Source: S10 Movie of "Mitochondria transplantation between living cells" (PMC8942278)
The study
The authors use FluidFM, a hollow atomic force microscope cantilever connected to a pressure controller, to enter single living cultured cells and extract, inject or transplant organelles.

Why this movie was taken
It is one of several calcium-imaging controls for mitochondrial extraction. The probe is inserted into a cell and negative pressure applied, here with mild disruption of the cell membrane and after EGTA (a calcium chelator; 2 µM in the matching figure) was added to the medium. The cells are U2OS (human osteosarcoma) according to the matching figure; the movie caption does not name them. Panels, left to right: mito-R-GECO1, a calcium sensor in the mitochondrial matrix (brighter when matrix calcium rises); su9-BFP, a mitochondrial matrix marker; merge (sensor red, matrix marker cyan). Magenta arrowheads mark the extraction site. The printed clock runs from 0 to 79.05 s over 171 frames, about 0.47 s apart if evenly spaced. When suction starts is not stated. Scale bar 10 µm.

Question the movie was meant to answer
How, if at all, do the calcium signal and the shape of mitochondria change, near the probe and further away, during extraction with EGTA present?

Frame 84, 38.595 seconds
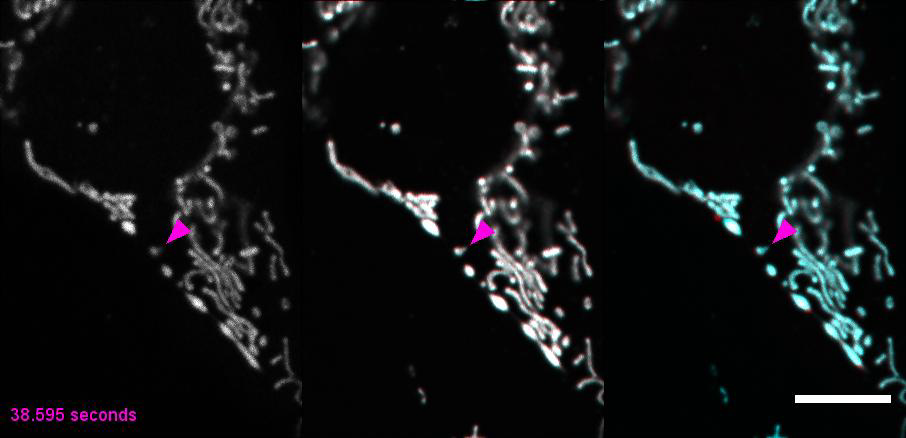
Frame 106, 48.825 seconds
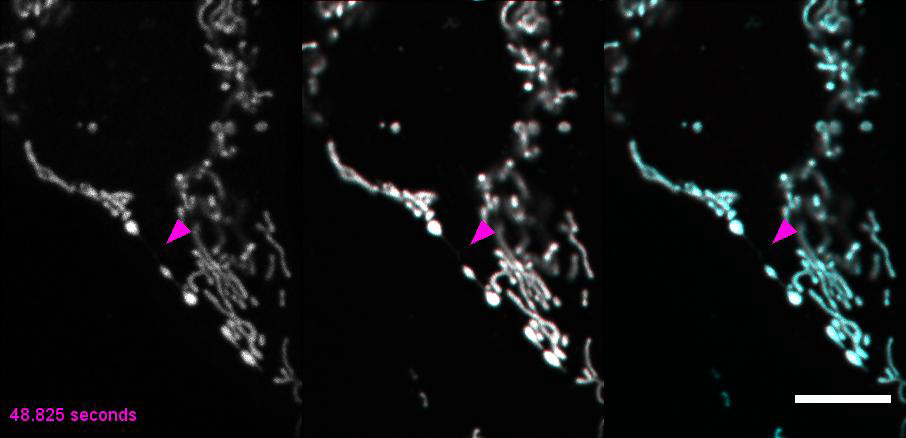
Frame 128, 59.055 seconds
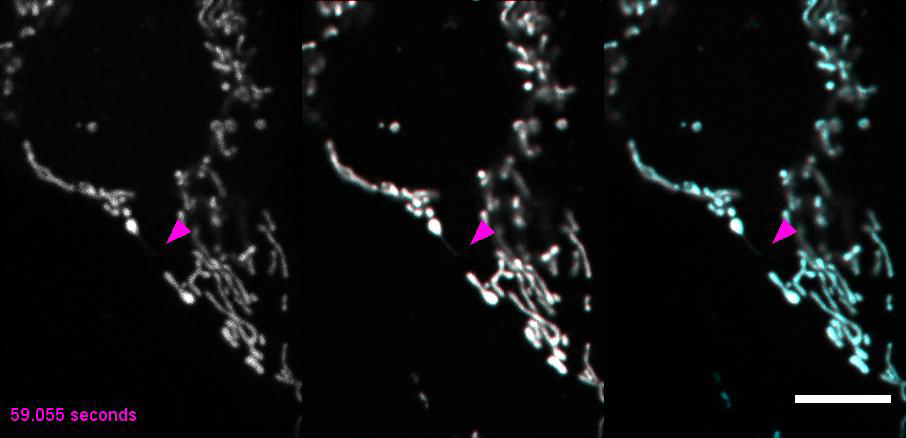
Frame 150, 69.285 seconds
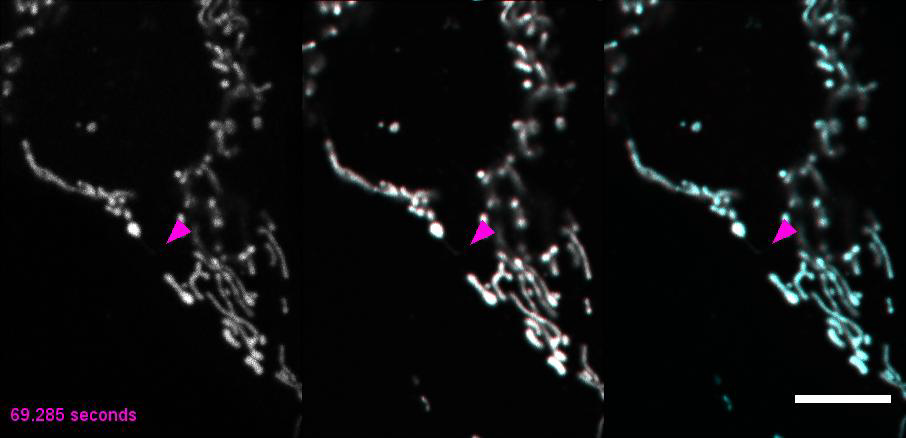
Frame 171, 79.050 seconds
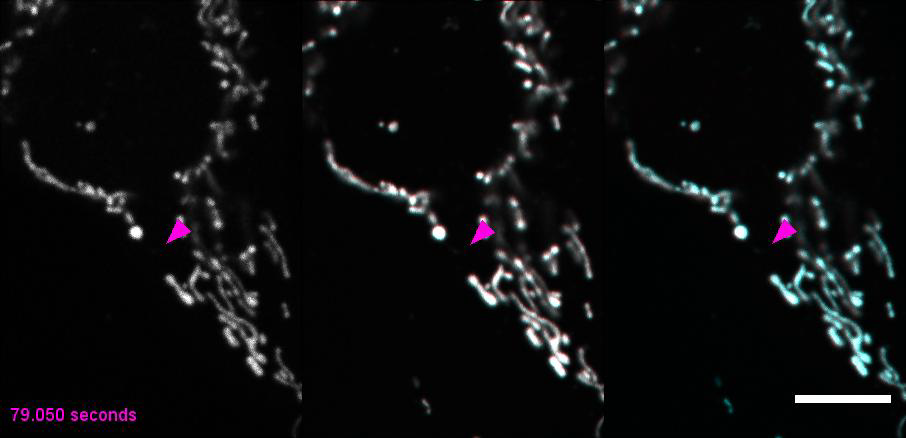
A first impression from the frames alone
After the link is lost, one half loses its pearls while the other keeps pearling although its thread looks slack. Both halves come from one strained tubule, yet their fates differ. The separated fragment goes from beads and spindles at about 49 s to filled rods by 79 s. On the tethered side the bead becomes rounder, a small intermediate bead separates from the cluster, and the cluster opens into a small loop, although the remaining su9-BFP thread is curved and fading. If tension alone maintained pearls, a slack thread should let both halves relax. Possible explanations are residual tension in an unlabelled membrane, a damaged or swollen tethered half, or loss of the cytoskeletal support that re-elongates tubules.

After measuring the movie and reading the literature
Cut mitochondrion refills; probe-held half stays beaded
In one stretched, beaded mitochondrion that breaks beside the suction probe, the freed side refills into a rod while the side still tied to the probe stays beaded, which may be because it is still being pulled.

Tension is the likely explanation here but it is untested: no pressure log, force readout or outer-membrane label exists for this cell, and the one independent check for renewed pull, beading of the left arm, was flat.

What is seen, in one tubule and one break, is that the freed half loses its pearls and the probe-held half keeps them. The halves are joined at first by a faint thread past the probe. The link to the lower half disappears between frames 104 and 108. Its neck then rises from 5-8% of bead brightness (frames 103-107) to 62% (frame 135), and its beads close up by about 1.8 um, some of this starting as the link thins. That order fits release of tension.

The upper half stays attached. Its thread is visible to the last frame, ends near the probe arrowhead and departs from straight by at most 1.7% excess length. The bead moves 0.8 um toward that end, and its neck to the cluster deepens until frame 163, then reopens slightly. So the first reader's puzzle, pearls on a slack thread, is not supported.

The bead does not simply round up. Its aspect ratio rises from 1.20 to 1.44 as the thread brightens and falls to 1.10 as the thread dims. A body giving membrane to a pulled tube becomes rounder, as PMC10998583 states, so I infer partial unloading, then perhaps reloading. Against this, the unloading phase began before the break, the thread also shortens and bows slightly, and the cluster itself moves away.

Two of four other movies opened agree. In S5 (measured) a released bead joins a rod within about 17 frames while the probe-side bead keeps its shape. In S6 (by eye) beads persist along a straight outer-membrane strand to the probe while detached strands refill. But S5 distal spindles also stay unfilled without a visible thread, so a sealed neck may hold a bead with no load. S9 had no break and S7 could not be judged.

Focus change is unlikely; swelling is not fully excluded because beads are saturated.

The paper already reports that the remaining tubule relaxes and recovers after separation and draws pearls reverting at zero pressure. What is left is the comparison within one tubule. S6B appears to plot this recording on a 17 s axis against 79 s on the movie clock, so rates are safer in frames. This supports the authors' model modestly and does not challenge it.

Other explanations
1. Force-free bead that cannot refill because its neck is sealed or it lacks tube membrane (about 0.2). For: S5 distal spindles and tail-retracted bead keep shape. Against: bead advances toward the probe and the upstream neck deepens to frame 163.
2. Slack thread with pearls kept by damage or swelling (about 0.1). For: bow, shortening, dimming. Against: arc/chord 1.017 or less; flat bead area and signal, weakened by saturation.
3. Focus change (about 0.03). Against: flat area, signal and arm sharpness.
4. Lost cytoskeletal support: no label; cannot be tested.
5. Matrix calcium: the paper plots no rise for this experiment (S6B); I could not test it in the beads because the display saturates.

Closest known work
Nearest: PMC8942278 (source, opened by passages and figures): pearling under pull, and recovery after fission or pressure release; left as new is only the side-by-side fate of two halves of one tubule and the bead/thread time course. PMC10998583 (opened by passages): tensile force pulls a thin tube from a mitochondrial body, which becomes rounder, then the tube breaks or retracts; differs in motor-driven pull and no pearls compared on two sides. PMC13627768 (opened by passages): pearling review; mechanical pearling without calcium rise and un-pearling; no two-half comparison in the passages read. PMC5679753 and PMC11617631: abstracts only, on force-induced fission and on tension-driven double-membrane fission.

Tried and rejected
Steady rounding of the bead: rejected, it elongates first. Slack thread: not supported by shape fits, though a small bow is real. Focus: unlikely. Left-arm beading as an independent sign of reloading: intensity variation flat, 0.31-0.34, against reloading. Cause of the early elongation as the break itself: rejected, it began before the break. Bead areas at the 0.35 threshold sometimes merge the neighbour bead and were not used. Seven searches for halves with different fates found none, but these match only titles and abstracts.

